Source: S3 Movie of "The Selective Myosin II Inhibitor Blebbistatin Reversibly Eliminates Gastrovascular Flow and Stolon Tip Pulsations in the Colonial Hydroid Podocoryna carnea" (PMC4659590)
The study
The authors film stolons, the tubes by which the colony spreads over a surface, and test what drugs acting on myosin II (blebbistatin) or actin (latrunculin B) do to the stolon tip and to the fluid-filled lumen inside.

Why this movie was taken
This stolon was cut from its colony, so it has no polyps; the paper calls the filmed end a severed tip. It was imaged live in a flow-through chamber by differential interference contrast at 400X, without fluorescent markers; a red filter (>580 nm) protected the drug from light. The protocol is DMSO control seawater for 60–90 min, blebbistatin (0.255 mM) for about 90 min, then control seawater again. The movie joins three selected intervals, so the clock jumps; the first is labelled "Prior to Blebbistatin" and the last "Post Blebbistatin". Clock in hours:minutes (00:53 in the first frame, 03:39 in the last); 8 s between frames within an interval. Scale bar 20 µm.

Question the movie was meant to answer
How do the tip and the lumen of an isolated stolon behave in each of the three intervals, and do they differ?

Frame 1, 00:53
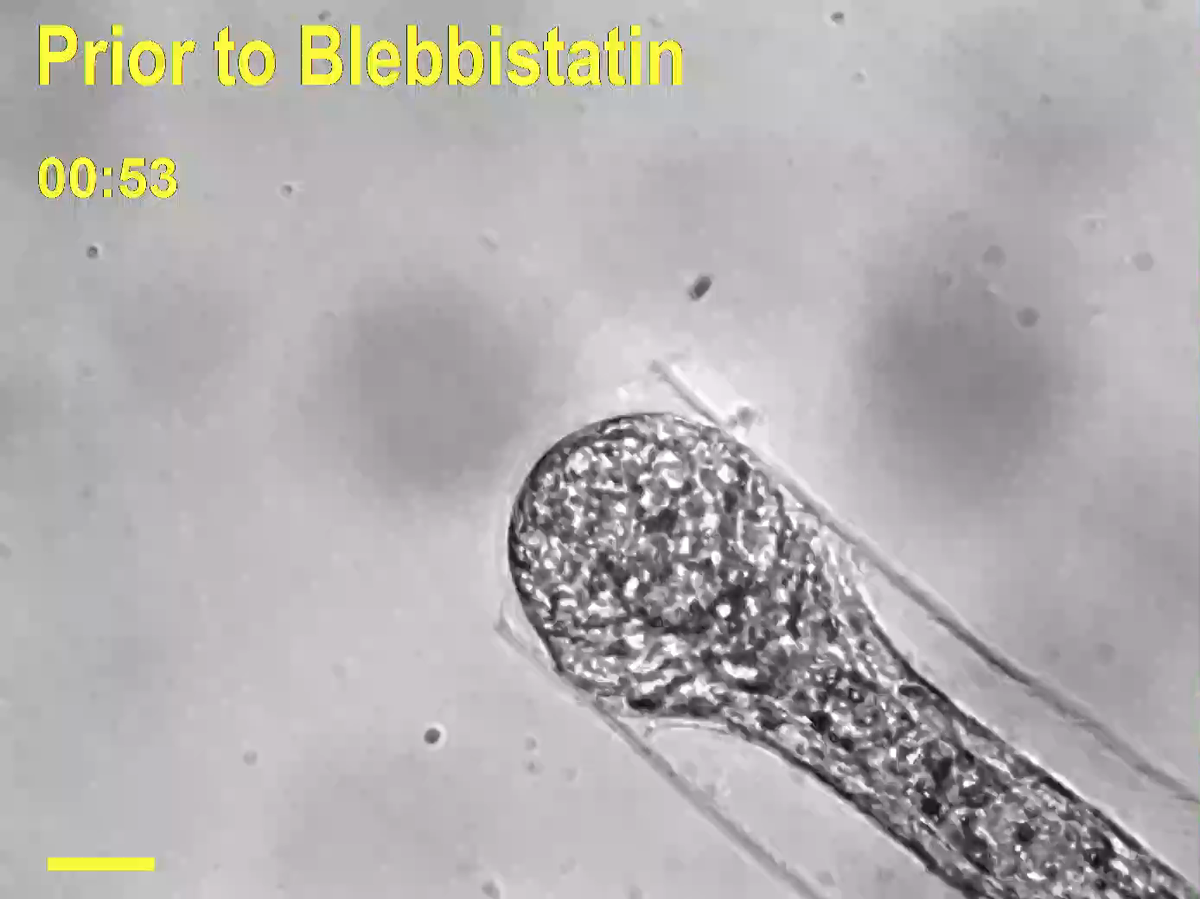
A hydroid stolon is a living tube of two epithelia, an outer ectoderm and an inner gastroderm, separated by thin mesoglea. It surrounds a fluid-filled gastrovascular lumen and is sheathed by a chitinous perisarc that the ectoderm secretes. In an intact colony, contracting polyps drive much of the lumen flow, while in other hydroids growing tips pulse rhythmically as epithelial cells change shape and the tip advances. With no polyps here, any filling or emptying of the lumen must come from the stolon's own tissue. Blebbistatin blocks myosin II's force-producing cycle, so the experiment asks whether actomyosin drives or shapes those movements, and washout asks whether they recover.

Now, in control conditions, the tip is a rounded, densely cellular dome about 60 µm across, roughly twice the width of the stolon behind it. The dome reaches the perisarc on both sides and bulges past its visible ends, whereas the narrower stalk stands clear of the sheath. The tissue looks intact, with a smooth, continuous outer margin. A granular core in the stalk probably marks gastroderm and lumen, but no open cavity is distinct in the tip, so the lumen may be nearly closed or out of focus there. One frame cannot show whether the tip is pulsing or advancing.

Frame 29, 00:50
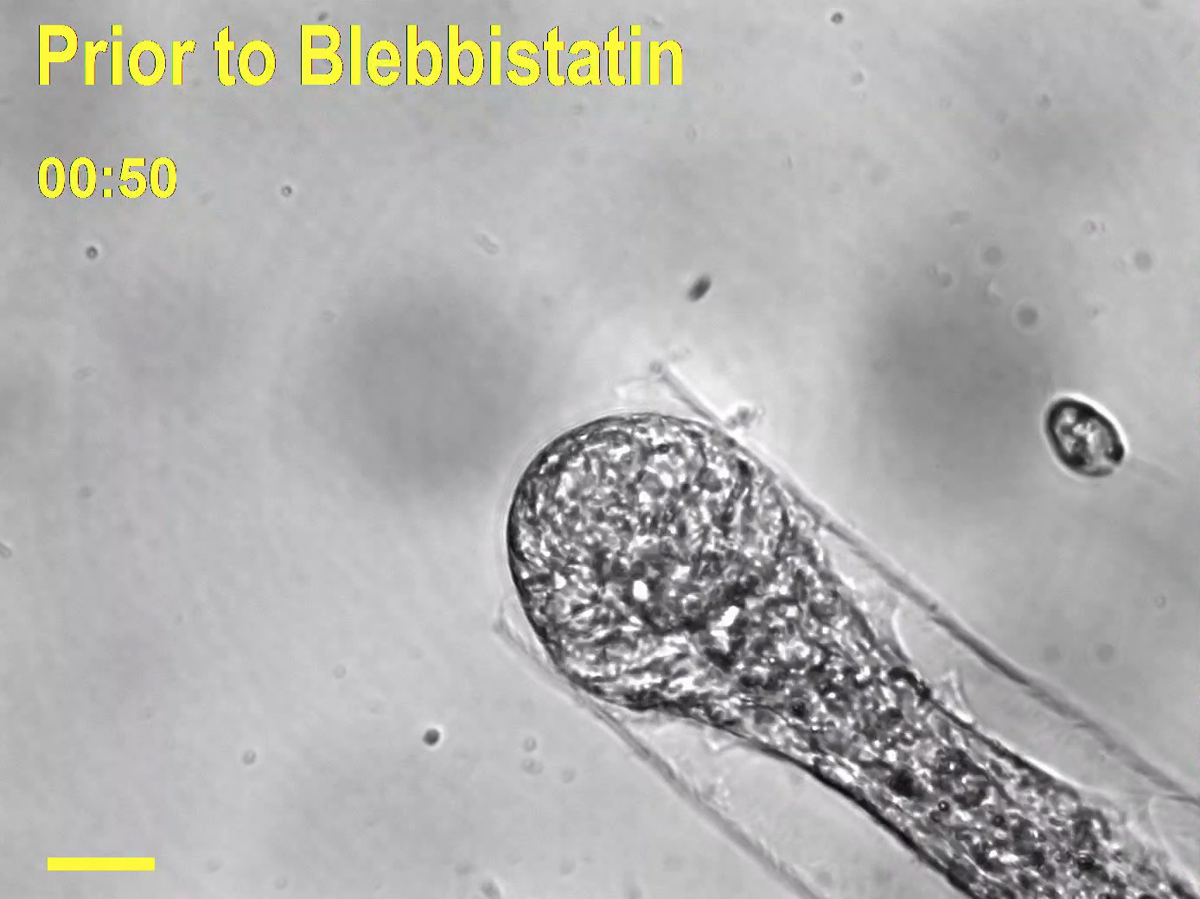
The isolated stolon runs through about one pulsation cycle in just under four minutes, so its own tissue can open and close the lumen without polyps. The dome margin first draws back by about 5 µm over roughly a minute as the neck broadens toward the perisarc and a cavity with suspended granules appears behind the tip. The tip then swells forward again within about half a minute and the cavity reaches the dome base, before closing as the neck narrows. This supports the earlier reading that the tip lumen was nearly shut, although focus shifts slightly at the widest stage. The tip ends within 1 µm of where it began, so this cycle gave no clear net advance.

Fluid pushed along the stolon by contraction farther back, or active shape change in the local epithelia, could each fill the tip. As the stalk narrows, thin strands hold it to the perisarc, probably ectodermal attachments under tension.

The clock falls, presumably counting down to drug addition; if playback is reversed, filling and emptying swap.

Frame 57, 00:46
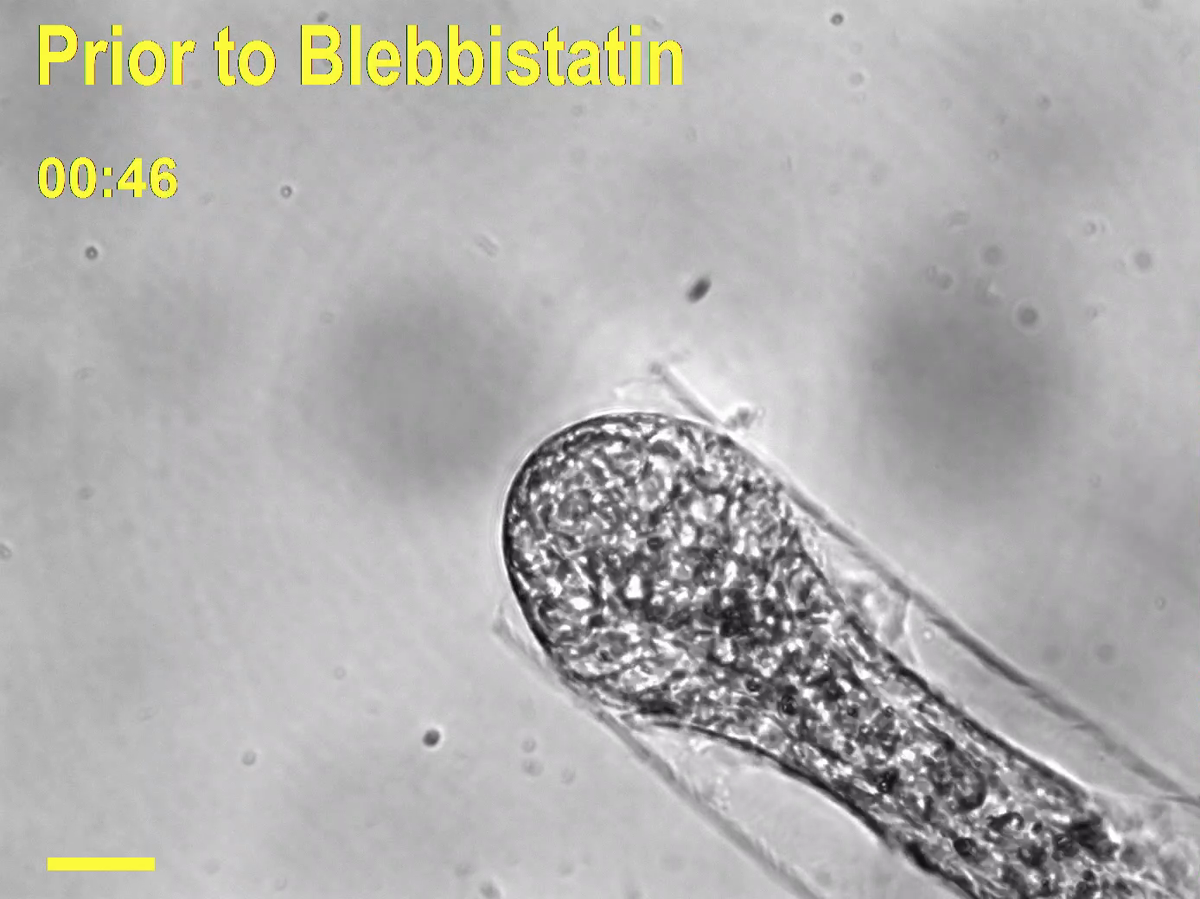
The stolon runs a second cycle, again in just under four minutes and in the same order as the first, so the isolated tissue keeps a repeatable rhythm before the drug.

The neck widens while the tip is still forward. The dome then draws back 5–6 µm and its margin becomes uneven. It re-extends to a smooth outline as a bright cavity opens at its base, and only afterward does the neck just behind it narrow abruptly and the cavity close. Squeezing at this neck is therefore unlikely to push the tip out. The stalk some 20 µm farther back does narrow, from about 34 to 30 µm, while the tip re-extends. That order fits a constriction moving tipward and pushing fluid into the dome before it reaches the neck, though shape change in the dome's own cells could also act.

A thin, clear layer stays in front of the retracted margin, probably young, flexible perisarc, so the dome seems to extend beyond only the thicker sheath. The tip ends about 1 µm farther forward, too little to establish growth.

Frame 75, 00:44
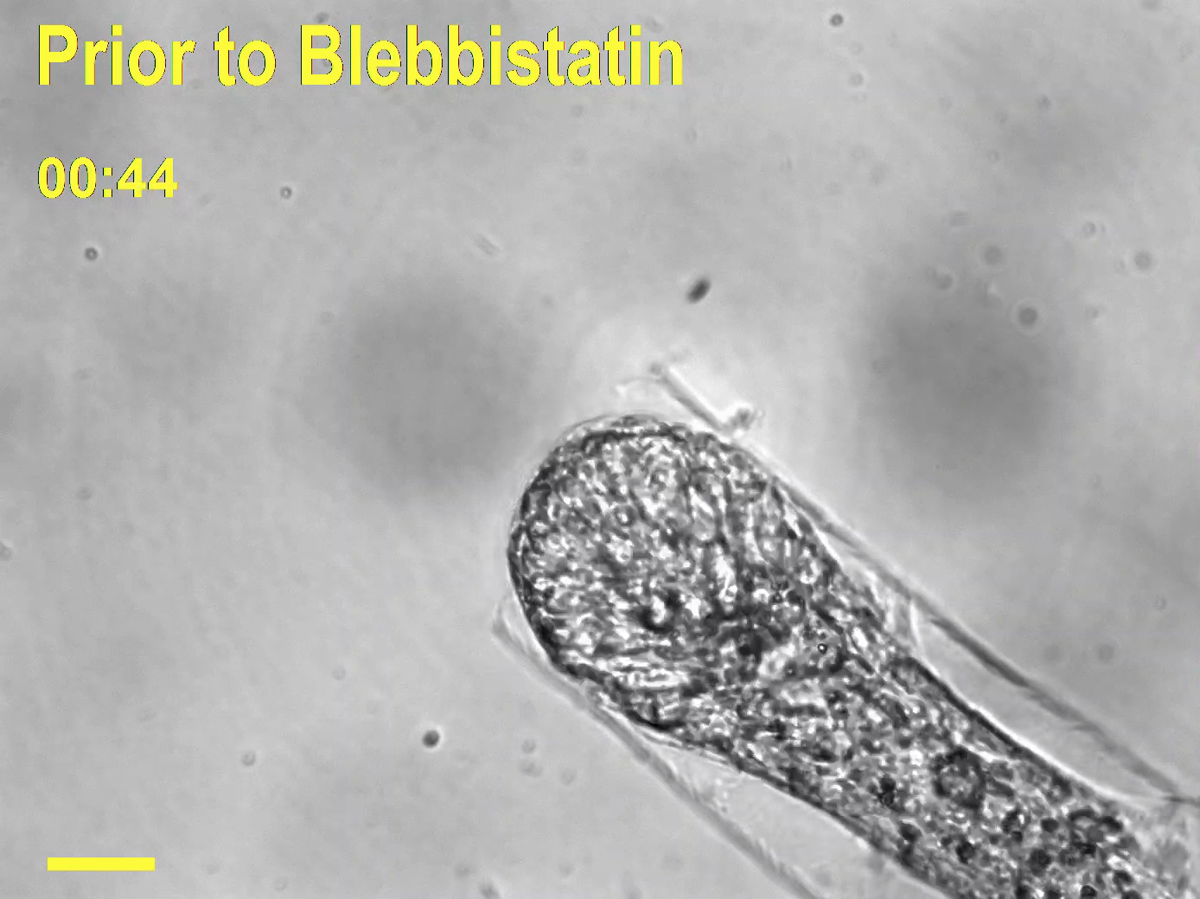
The stolon begins a third pulsation, again with the neck widening as the dome starts to draw back. The neck broadens quickly, mostly within about half a minute, and the strands to the perisarc shorten as the gap closes. The dome then retracts about 5 µm, leaving the thin clear layer ahead of its uneven margin. By the end it has re-extended roughly half of that distance, so a gap remains at the front.

Tissue moves stalkward about 5 µm near the dome front, 2–3 µm in the neck and 1 µm farther back, so the stolon end is shortening lengthwise, which pulls the tip back and could thicken the neck. P. carnea stolons have gastrodermal muscle fibres running along the axis to the tip, and their contraction was proposed to close the lumen (PMC3743812). Here retraction instead accompanies a broader stalk with widely spaced granules, so fluid arriving from farther back may also take part.

During retraction, elongated profiles line up across the dome flanks, probably epithelial cells lengthening or tilting, though a focus change could also reveal them. Active shape change in the tip thus remains possible.

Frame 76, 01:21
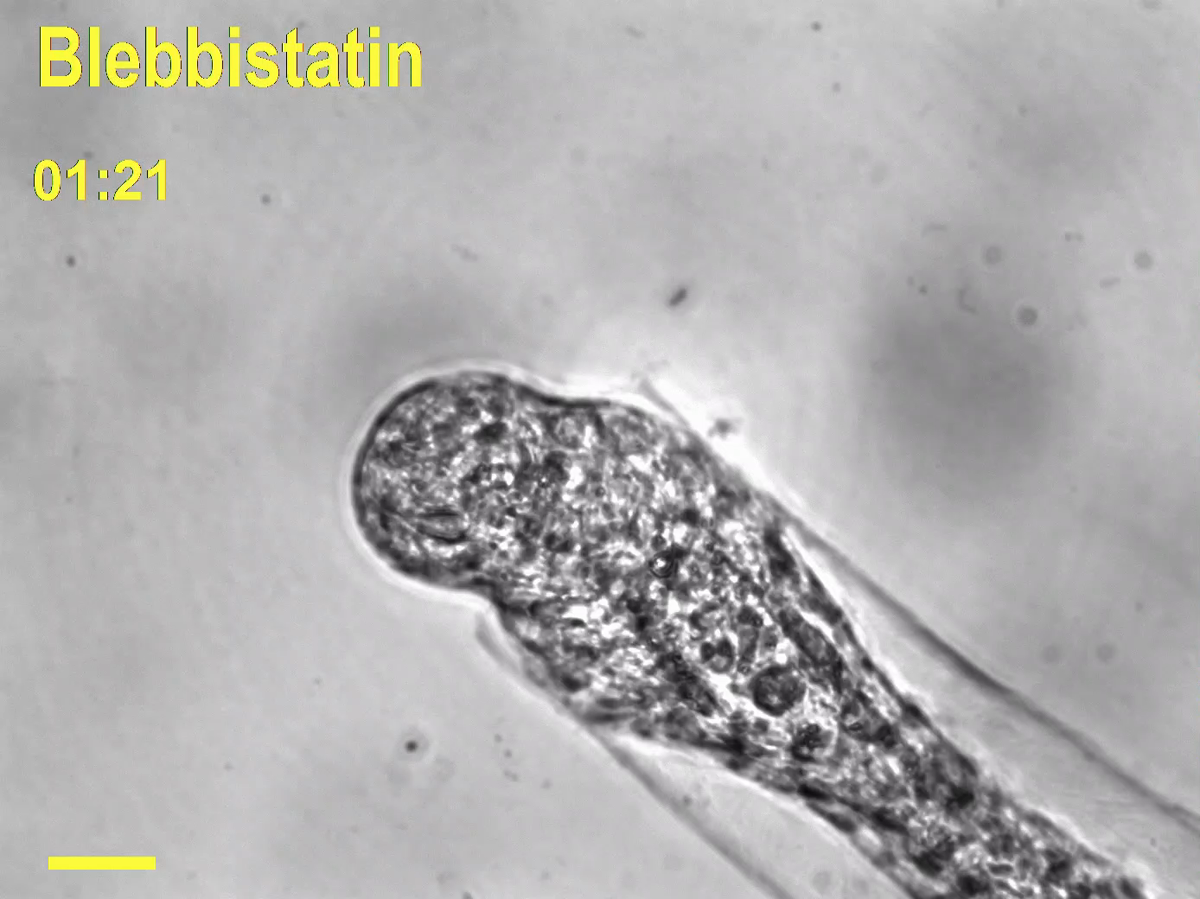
The stolon, now in blebbistatin, has pushed a rounded knob of tissue about 25 µm beyond its former front, well past the thick perisarc, even after allowing for a small shift of the field. The clock probably gives time before and then after drug addition, so the gap is about two hours, shared between control water and drug. This comparison cannot say when the tip advanced, nor that blebbistatin caused it.

The knob is about 40 µm across, narrower than the old 60 µm dome, and indented where it leaves the sheath. Growth could explain it. Alternatively, with myosin II inhibited, the tissue may have lost tension and bulged through the opening under internal pressure.

The smooth, continuous margin argues against gross breakdown. Dark round bodies up to about 9 µm now lie among pale gaps in the neck, perhaps gastrodermal cells or loose lumen contents. No open cavity reaches the tip. One frame cannot show whether pulsation has stopped.

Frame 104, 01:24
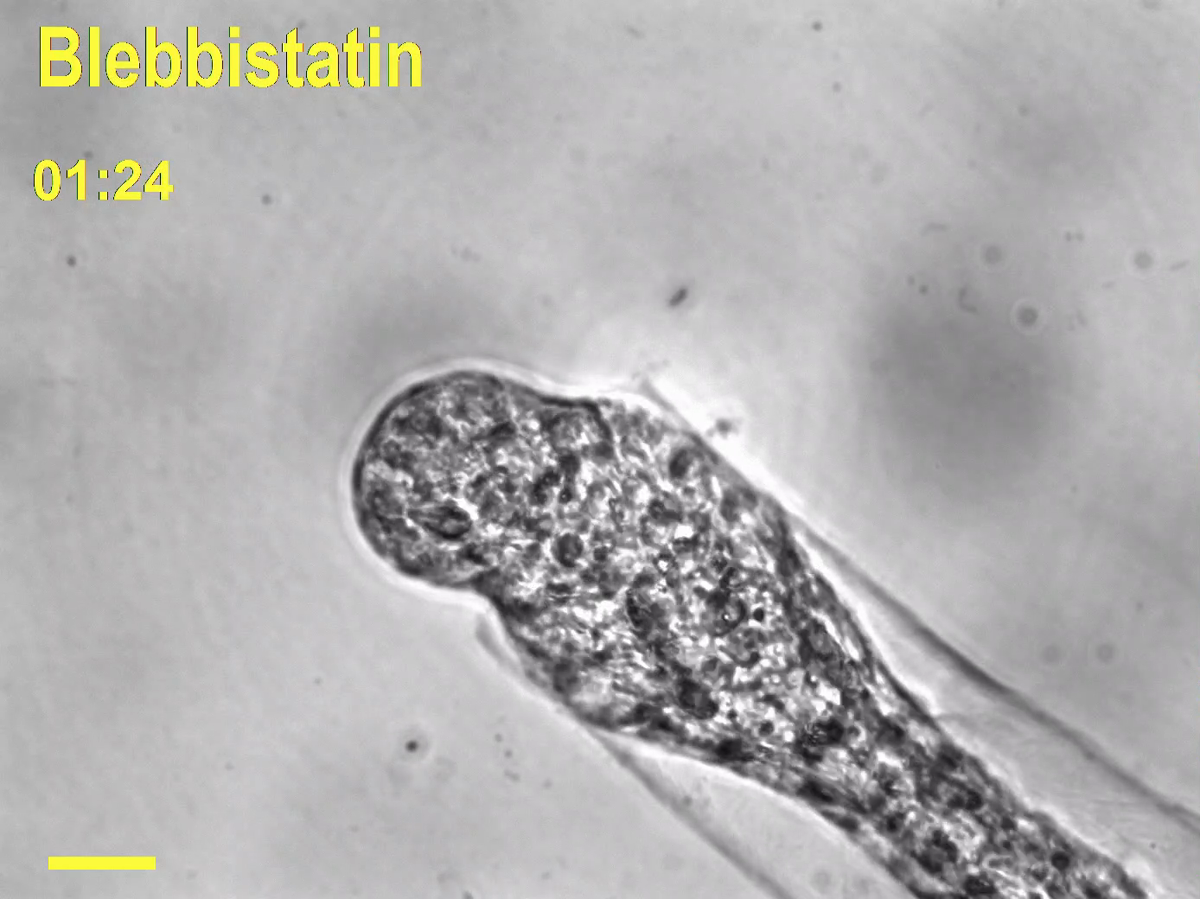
The stolon in blebbistatin has lost its visible tip pulsation: for nearly four minutes, about one control cycle, the knob neither retracts nor re-extends. Its front stays within about 0.5 µm, whereas control retractions were 5–6 µm. The neck never broadens to the perisarc, and no cavity opens and closes at the tip. The slender stalk behind is not rigid: it swells by about 3 µm and partly narrows again, against 7–12 µm in control. This fits a need for myosin II, whether in the tip's own cells or in tissue farther back that drives fluid forward, with some weak movement surviving. Solvent effects, off-target effects and gradual decline of the severed tissue remain possible, so recovery after washout is the key test.

The interior is not wholly still. Large round bodies in the neck shift by a few micrometres, change outline and fade, although a focus change accounts for some of this. Some may be loose lumen contents stirred by gastrodermal flagella, which need no myosin II, but flagella are not resolved. The still front makes rapid bulging unlikely now, yet slow growth averaging 25 µm over two hours would add only about 0.8 µm here, too little to detect.

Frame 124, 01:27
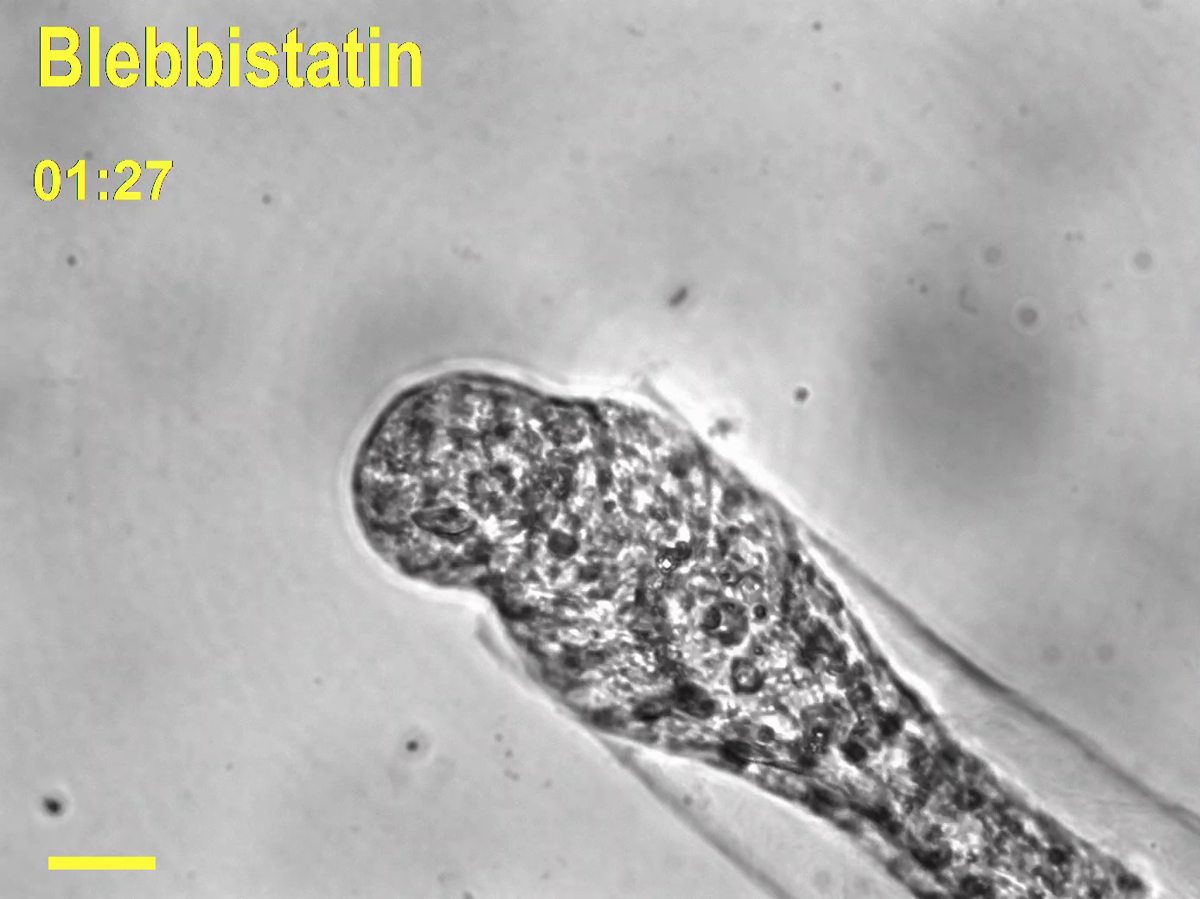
The stolon in blebbistatin still shows no tip pulsation. The knob's front stays in place, so the quiet period now covers about six minutes, nearly two control cycles. A slowed tip rhythm is therefore less likely, though a very long cycle is not excluded. The stalk behind the neck changes only slightly, widening again by about 2 µm, so any remaining filling is weak and does not reach the tip as movement. The steady outline also suggests that the tissue holds its shape against the lumen fluid without strong rhythmic contraction.

Inside the neck, rounded bodies up to about 9 µm across, some with dark inclusions, come into view in pale surroundings. Two neighbours shift roughly 3–5 µm toward the stalk, then similar bodies lie nearer the tip again, and their inclusions change side as if the bodies turn. A small dark spot beside them and a dark cell closer to the knob stay fixed and sharp, so drift or refocusing alone is an unlikely cause. The bodies are probably loose cells or food-laden fragments in a narrow lumen, stirred by flagella or weak residual flow. Gastrodermal cells bulging into the lumen are an alternative.

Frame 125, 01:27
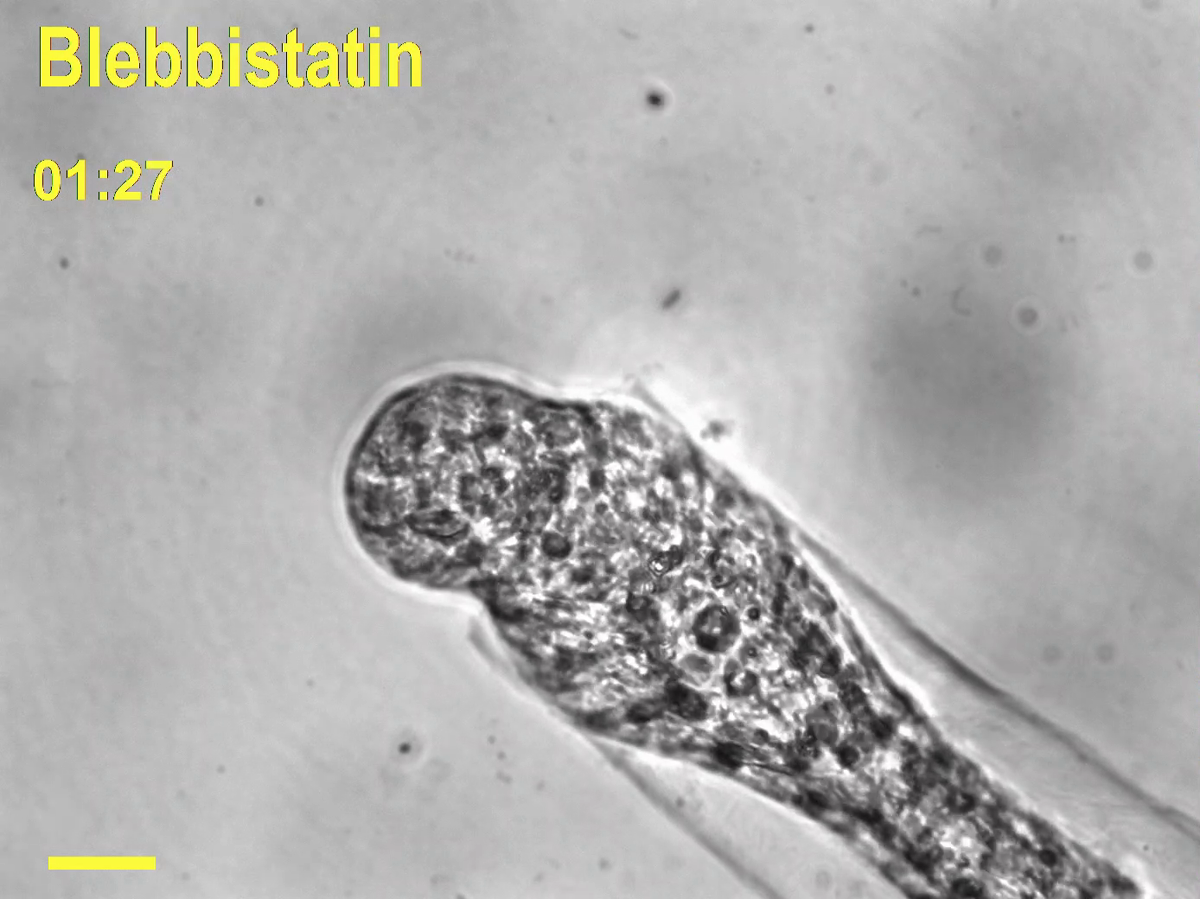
The stolon in blebbistatin remains quiet. The knob and the perisarc edge move together by about 1 µm, along with nearby particles, so this is a shift of the whole field and not tip advance. Relative to the sheath, the front and neck width hold steady. Only 8 s have passed, a small fraction of a control cycle, which adds little to the case for lost pulsation.

Small-scale movement continues inside the neck. The largest rounded body, about 8 µm across, stays near its neighbours, but the dark inclusion that sat at one edge is no longer distinct there, and a paler rounded body appears beside it. The body probably turned, or its contents rearranged, and a slight focus change could contribute. Turning in place would fit loose material stirred by flagella better than bulk flow along the lumen, since the refractile granule and the dark cell nearer the knob keep their places. Still, a vacuolated gastrodermal cell remains possible.

